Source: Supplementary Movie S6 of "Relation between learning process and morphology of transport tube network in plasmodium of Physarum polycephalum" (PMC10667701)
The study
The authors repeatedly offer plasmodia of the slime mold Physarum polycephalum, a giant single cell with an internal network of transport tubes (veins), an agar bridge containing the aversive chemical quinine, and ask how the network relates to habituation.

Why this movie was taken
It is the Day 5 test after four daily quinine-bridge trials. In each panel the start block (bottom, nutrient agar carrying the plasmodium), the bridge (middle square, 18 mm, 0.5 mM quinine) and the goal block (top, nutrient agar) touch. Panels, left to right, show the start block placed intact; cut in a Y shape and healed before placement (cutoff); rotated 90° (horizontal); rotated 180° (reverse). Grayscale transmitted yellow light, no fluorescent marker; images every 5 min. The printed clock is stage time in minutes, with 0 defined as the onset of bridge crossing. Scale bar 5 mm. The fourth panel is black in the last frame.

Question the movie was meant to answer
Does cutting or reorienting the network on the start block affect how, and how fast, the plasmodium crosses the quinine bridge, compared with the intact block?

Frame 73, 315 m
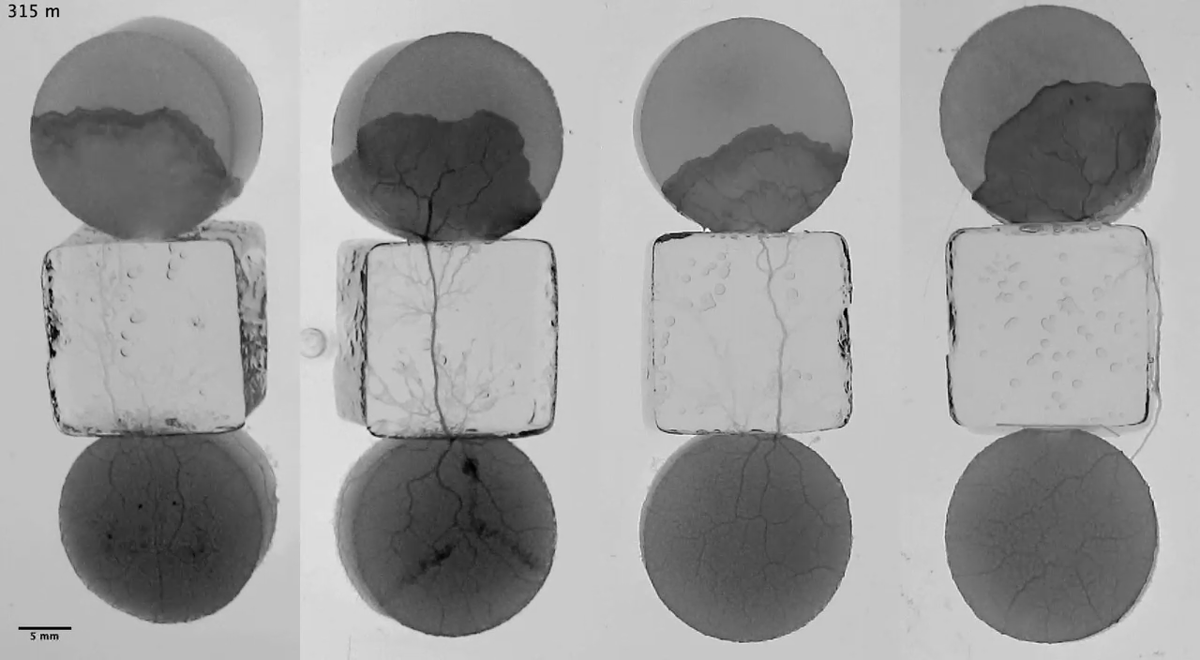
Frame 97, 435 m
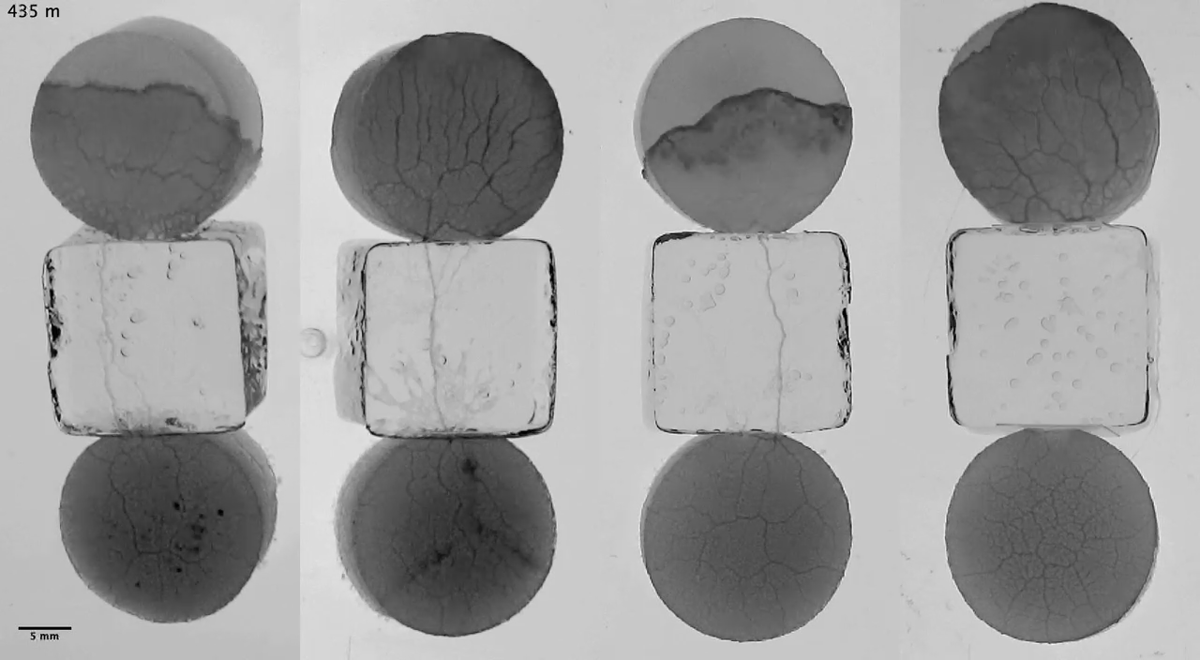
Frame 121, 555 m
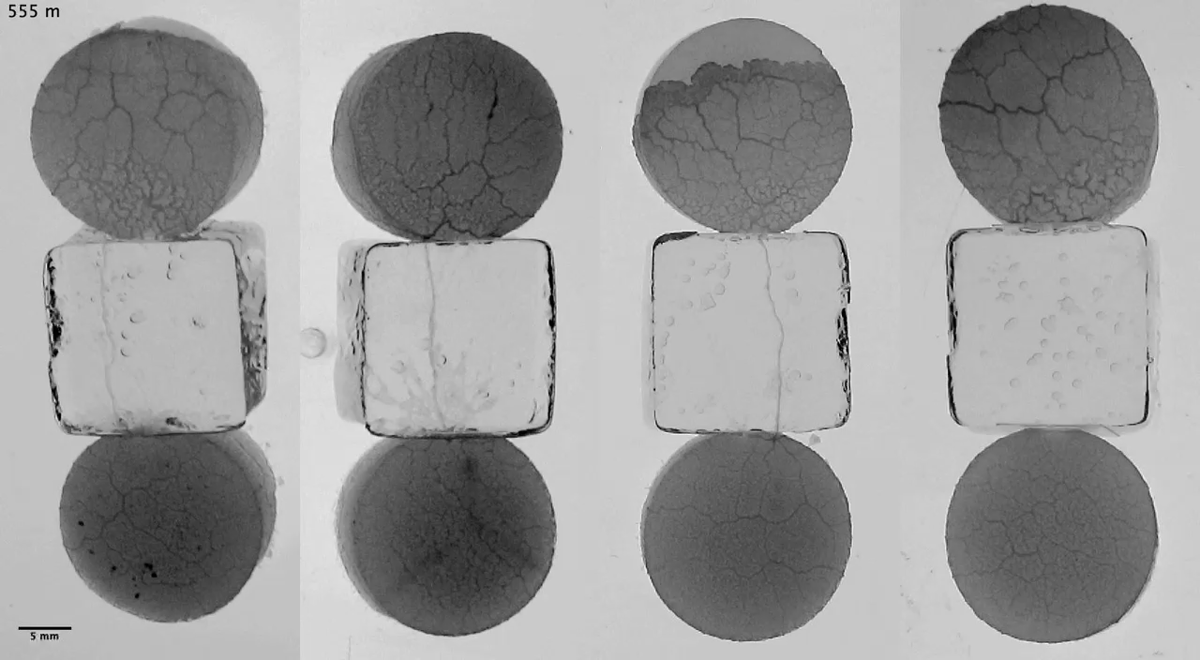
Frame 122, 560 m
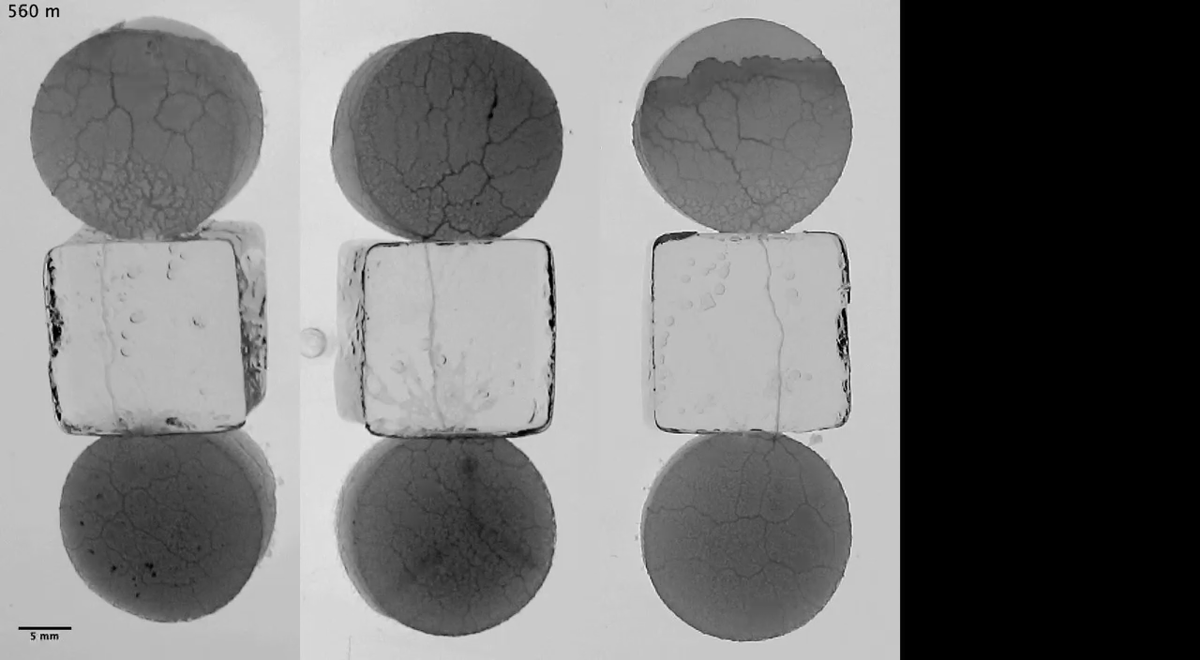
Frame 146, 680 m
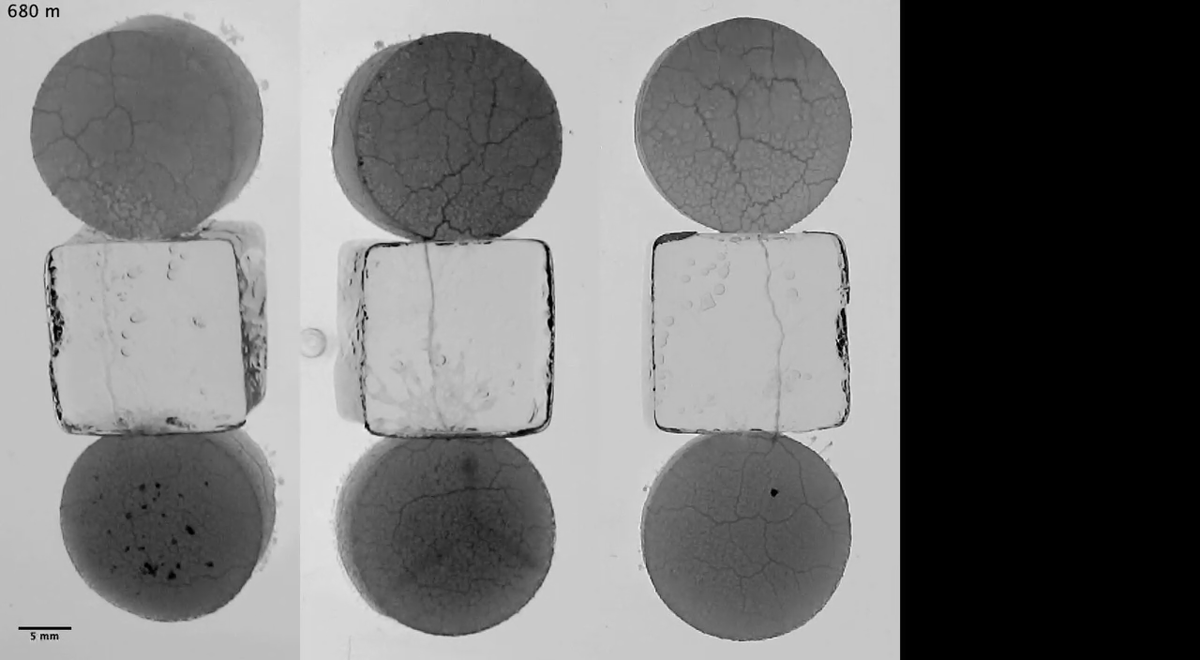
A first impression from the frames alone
Stepwise front advance appears coupled to a slow cycle of the whole sheet: dense rim, scalloped lobes with strong veins, smooth sheet with faded veins. Seen: at 465 and 520 min the rim is a dense band. At 545-555 min it is scalloped and veins behind it stand out. At 495 and 575 min the rim is pale and the sheet smooth with faint veins. By 600 min veins and scallops are back, and by 655 min veins are faint again. The notes treat rim steps and vein fading separately, but their order suggests one block-wide cycle lasting about an hour. Known: Physarum contractions last 1-2 min, far faster. Inference: a slow oscillator, for example of cortical stiffness or sol-gel balance, alternately pools cytoplasm in the rim, the veins and the sheet. The local stiff-margin explanation alone does not predict changes far behind the front.

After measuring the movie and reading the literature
Slime mold advances in 75-minute cycles
While covering a fresh food block, two of the four giant cells in this movie moved forward in bursts about 75-80 minutes apart: material gathered at the rim, then veins stood out behind it as the edge advanced, and then the sheet turned smooth again.

Two limits first. What drives this cycle was not tested: no fast imaging, actin, calcium or stiffness data exist here. And the formal coupling test, phase-randomised surrogates, was mostly non-significant, because few cycles are available.
The first reader nevertheless saw something real. In the horizontal panel the plasmodium pauses, and a diffuse dark zone behind the margin condenses into a black rim. Veins stand out in the sheet behind, pale lobes leave the rim, and the sheet turns smooth. Checks show two rounds in every frame; the vein layout differs between rounds, so veins re-form.
Dense rims fall at 215, 285, 365, 445 and 520 min, averaging 76 min apart, not an hour. Rim, vein and speed signals each have an autocorrelation peak at 80 min. Intact does the same at about 75 min; cutoff and reverse advance smoothly. So 2 of 4 panels step. In those two, 9 of 9 rim events are followed by a vein peak and 8 of 9 by a speed peak. Vein contrast leads speed in 5 of 8, ties in 2 and lags in 1: rim first, then veins and advance roughly together. Speed after the rim exceeds random times (p=0.003 horizontal, p=0.017 intact), but that null ignores periodicity.
Steps also appear in Movies 1, 3 and 4, including control, so quinine and rotation are not needed; Movie 5 is weak and Movie 2 unresolved. In Movies 3 and 4, 12 of 14 rim events before covering are followed by veins then advance, yet 8 of 22 advances have no detected rim event. These counts were made after the fact.
Aliasing is very unlikely: the same period range appears at finer spacing, and one probable shared sample has matching speed profiles (r=0.98 at the best shift). It is not formally closed, since 2-min sampling is slower than the contraction. Inferred keyframes exaggerate veins at 555 min without creating the cycle.
The cycle is weak after the block is full here, and sheet brightness barely cycles; texture changes, not overall density. Both slightly favour a mechanical loop, in which the rim stalls, fills and breaks out, over an autonomous oscillator, but neither is excluded.
The paper reports covering duration, tube angle and minute-scale thickness oscillation only; Figures 1, 4-6 and 8-13 were read by caption. The nearest opened paper, review PMC10770251, gives a 1-5 min rhythm. Older non-open Physarum work could not be checked, so novelty is uncertain.

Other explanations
1. Local margin stall and release, with veins changing as flow to the rim changes (about 45%, compatible with the observation). For: rim first in 9 of 9 events; weak once no free front remains. Against: veins change far behind the front, and some vein peaks continue after covering in Movies 3 and 4.
2. Autonomous slow oscillator (about 30%). For: vein autocorrelation peak within 70-82 min in 4 of 8 panels of Movies 3-4 (80-88 in one of them), control and quinine. Against: smooth advance in cutoff and reverse; weak after covering; 3 of 8 panels gave no peak (short records).
3. Independent cycles of rim and veins that share a period without coupling (10%). For: phase surrogates mostly non-significant. Against: repeated order counts.
4. Chamber cycling (5-10%). For: similar periods in dishes filmed together. Against: cutoff and reverse do not step. Panel clock alignment is unknown.
5. Aliasing of the roughly 50-80 s contraction (about 3%). Against: smooth changes over 5-10 frames; same period range at 5-min and 2-min decoded spacing, where an alias would normally differ; speed profiles of the probable shared sample match, r=0.98 at the best of 70 shifts, median 0.32. Limits: 2 min is still slower than the contraction, and Methods state 5-min imaging while Movies 3-4 are labelled 1 min per frame; no repeats were seen in the frame differences printed.
6. Compression, focus or lighting (2%). Against: flat background, survives keyframe removal, the front itself steps.
7. Quinine or rotation (3%). Against: control Movies 1 and 3.

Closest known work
Nearest opened: PMC10770251 (review, opened by keyword): 1-5 min shuttle rhythm, dense search front with tubules behind, and anticipation of hourly stimuli (Saigusa 2008) with an untested idea of endogenous timing. Same: front/vein anatomy, hour-scale timing idea. New here: a spontaneous 70-80 min rim-vein-advance sequence, not in the passages read.
PMC10667701 (opened): same movies; minute-scale oscillation and covering duration only.
PMC5611581 (opened by keyword): expansion imaged every 12 h, too slow to see this.
PMC6478327, PMC6688797 (not opened; abstracts): flow and poroelastic models of much smaller plasmodia.
PMC11528663 (not opened; abstract): network growth and vein contraction under stress.
From memory, untested: older, mostly non-open work on multi-period Physarum rhythms (Ueda, Takagi, Coggin and Pazun, Kuroda), the likeliest prior reports.

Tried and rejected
A fixed darkness threshold for coverage failed in the horizontal panel (false falls after 500 min); replaced by monotone column tracking and kymographs. Phase-surrogate cross-correlation ran and was mostly non-significant; reported as evidence against. A strict rim-then-vein-then-speed order was rejected for the main movie (5 of 8, ties 2, reversed 1). 'About an hour' rejected for about 76 min. Cycling to 655 min not supported after covering. Rim events after covering in Movies 3-4 follow a fixed edge and were not counted. Seven literature searches found no hour-scale cycle.

